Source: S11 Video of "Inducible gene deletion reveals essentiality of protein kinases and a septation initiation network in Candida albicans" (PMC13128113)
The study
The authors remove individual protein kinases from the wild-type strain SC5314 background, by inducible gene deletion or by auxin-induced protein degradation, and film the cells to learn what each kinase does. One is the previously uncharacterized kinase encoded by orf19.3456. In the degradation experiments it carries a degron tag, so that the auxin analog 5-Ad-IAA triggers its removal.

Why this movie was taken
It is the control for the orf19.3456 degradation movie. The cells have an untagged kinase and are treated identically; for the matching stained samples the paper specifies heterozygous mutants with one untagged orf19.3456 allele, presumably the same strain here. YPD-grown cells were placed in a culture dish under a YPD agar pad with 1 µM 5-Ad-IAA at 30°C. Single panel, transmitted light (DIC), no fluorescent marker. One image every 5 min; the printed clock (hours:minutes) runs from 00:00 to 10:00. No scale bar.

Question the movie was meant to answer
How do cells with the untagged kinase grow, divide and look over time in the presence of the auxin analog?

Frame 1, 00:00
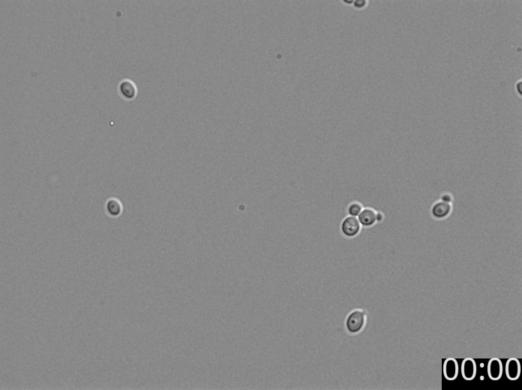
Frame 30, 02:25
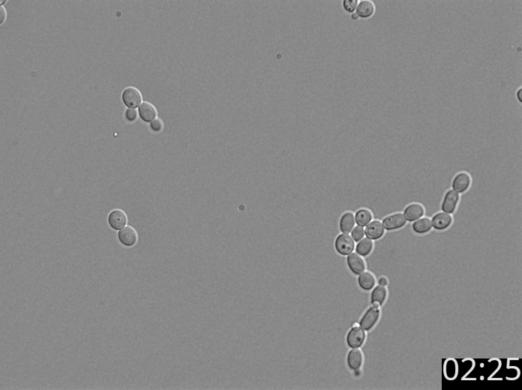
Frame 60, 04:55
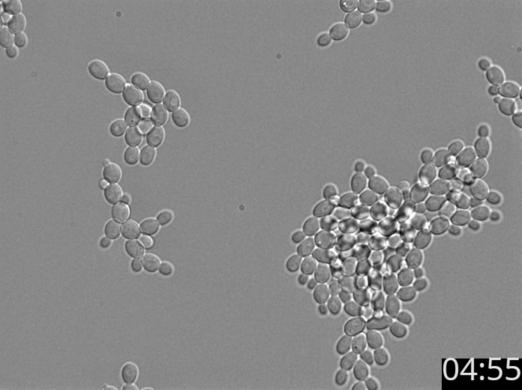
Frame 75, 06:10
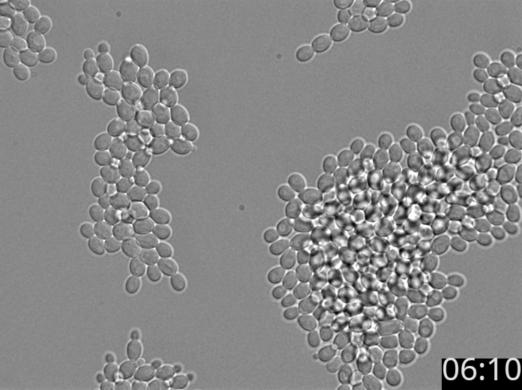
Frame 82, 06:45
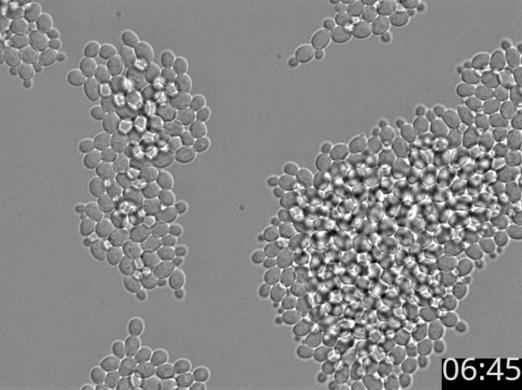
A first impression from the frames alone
Elongated daughters come from an early time window, and at least one group shows a near-pause in bud growth first. Seen: buds present at 00:00 on the right-hand founders grow little until about 00:30, then extend quickly into elongated daughters by 00:50-01:05. A new cluster bud at about 00:50 also becomes fairly elongated. The left-hand founders, which first bud at about 01:00 and 01:20, make oval first daughters. So being a first daughter does not predict elongation; bud growth in the first hour under the pad does. Established: bud shape depends on the switch from apical to isotropic growth, which Cdk1-cyclin activity helps control. Inference: transfer may briefly stall buds and delay that switch. This refines the summary, which called the first daughters elongated. Few founders support it, and the analog cannot be separated from transfer here.

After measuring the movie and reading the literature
Yeast's early buds after refeeding are often longer
After overnight-grown Candida cells were put under fresh food, buds grew slowly for about 20 minutes, and 8 of 15 buds that grew out in the first hour became clearly long cells against 1 of 12 later ones, but one of the four measured control movies showed the opposite.

The deciding tests, changing the inoculum, adding farnesol, omitting the analog with matched pre-culture, or marking actin and nuclei, cannot be run on these movies. The pattern is measured; its cause is not.

Candida buds grow first at the tip and then all round, and the length of the tip phase shapes the daughter. The first reader saw long daughters from founders already budding at the start, after a pause, and ovals from two late founders.

The description holds. In the first 20 minutes buds A and B lengthen by 0.1 and 1.5 px, against 10.8 and 7.7 px in a later 20 minutes; C, just emerging, slows rather than stops. B is a round knob until 00:30, then restarts as a narrow point, and D emerges at 00:35. A-D reach aspect ratios of 1.60-1.88, against 1.24 and 1.20 in the left founders.

Across four treated controls, 8 of 15 daughters starting before 60 minutes reach 1.6, against 1 of 12 later. The difference survives shuffling within movies (p=0.015) and taking one daughter per group (p=0.024). Against it: without this movie p=0.085, S13 is reversed, five early daughters stay below 1.55, and scoring was unblinded.

The explanation is only partly supported. A held bud is not sufficient: none of three buds present at time zero in S9 and S13 reaches 1.6. Nor is it needed: five of six buds first emerging at 25-45 minutes in S9 and S15 do. The slow start is seen in all six groups tracked with a bud at time zero, in three movies. Unbudded cells also show no early area gain, though focus drift makes that soft. Founder state remains confounded with time.

The paper offers a likely setting: filmed cells came from overnight YPD cultures, diluted in water and covered with fresh YPD agar in a prewarmed chamber. I infer slow resumption from saturation. The nearest paper opened, PMC3139633, reports transient hyphal induction on such transfer at 37°C and unstable Nrg1 even at 30°C, but yeast form at 30°C. A mild version of that response could lengthen some buds here; S13 speaks against a general rule.

S11 Fig C-D, the matching stained controls, shows yeast-shaped cells at 0, 4 and 6 h in liquid, too coarse to show the first hours. Neither the other figures opened nor the response letters report a lag or early elongation. What is left is a modest, inconsistent effect of a known kind, and a caution against scoring the first generation after plating as a mutant phenotype.

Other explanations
1. Stall delays the apical-isotropic switch in buds already present (first reader): about 20%. For: B's pointed restart, 3 of 3 such buds elongated in this movie. Against: in S9 and S13 0 of 3 buds present at 00:00 reach 1.6 (1.57, 1.40, 1.33), whereas 4 of 6 buds first emerging at 25-45 min in S9 and S15 do (1.83, 1.90, 2.33, 1.67, 1.78 are five; U1 1.44 is the exception, so 5 of 6 counting both movies). A held bud is neither needed nor sufficient. No marker.
2. Founder state (large or already cycling mothers v small G1 cells): about 30%, confounded with time. For: late isolated founders make ovals in S11 and S9. Against: isolated late founders W1 1.56 (S15) and K1 1.68 (S13). Pairs from the same group fall in 4 of 5, but daughter rank is confounded there too.
3. Auxin analog: below 5% on prior knowledge, not testable: all four measured movies contain it, and S1 and S4 also differ in pre-culture.
4. Focus or halo error: about 15% for the apparent pause, about 5% for the shape contrast (fit and hand axes agree in direction).
5. Haploinsufficiency of this kinase: below 5%; similar shapes in the S9 and S15 control strains.

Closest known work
Nearest, opened at passages: PMC3139633. Stationary cells put into fresh medium at 37°C make transient hyphae; Nrg1 is unstable on inoculation even at 30°C; farnesol blocks this. Same: saturated-to-fresh transfer and a transient early effect. Different: it reports yeast form in YPD at 30°C and, in what I read, no bud aspect ratios. Left as new: only a modest, inconsistent early excess of long daughters at 30°C with 5-min timing.
PMC5343172 (opened at passages): stationary cells respond more strongly to hyphal induction; Cln3 restrains Ume6. Different: inducing conditions and engineered expression.
PMC4305328, PMC2714844: search results only, background on Cdc28 and morphogenesis. Reference 30 of PMC3139633 (release from quorum sensing on resumed growth) was searched for, not returned, and is known only through that paper.

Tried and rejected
Watershed splitting gave unusable aspect ratios; replaced by edge-fitted ellipses plus hand axes. Fit A2 locked onto the wrong edge, excluded. Cluster length after frame 23 not used (merging). No near-zero frame difference in frames 1-30, so a repeated frame does not mimic the pause. An attempt to measure untreated S1 and S4 first daughters gave partly cropped views and was not turned into numbers. 'A bud at 00:00 predicts elongation' rejected: 3 of 6 at AR >=1.6, 0 of 3 outside this movie.

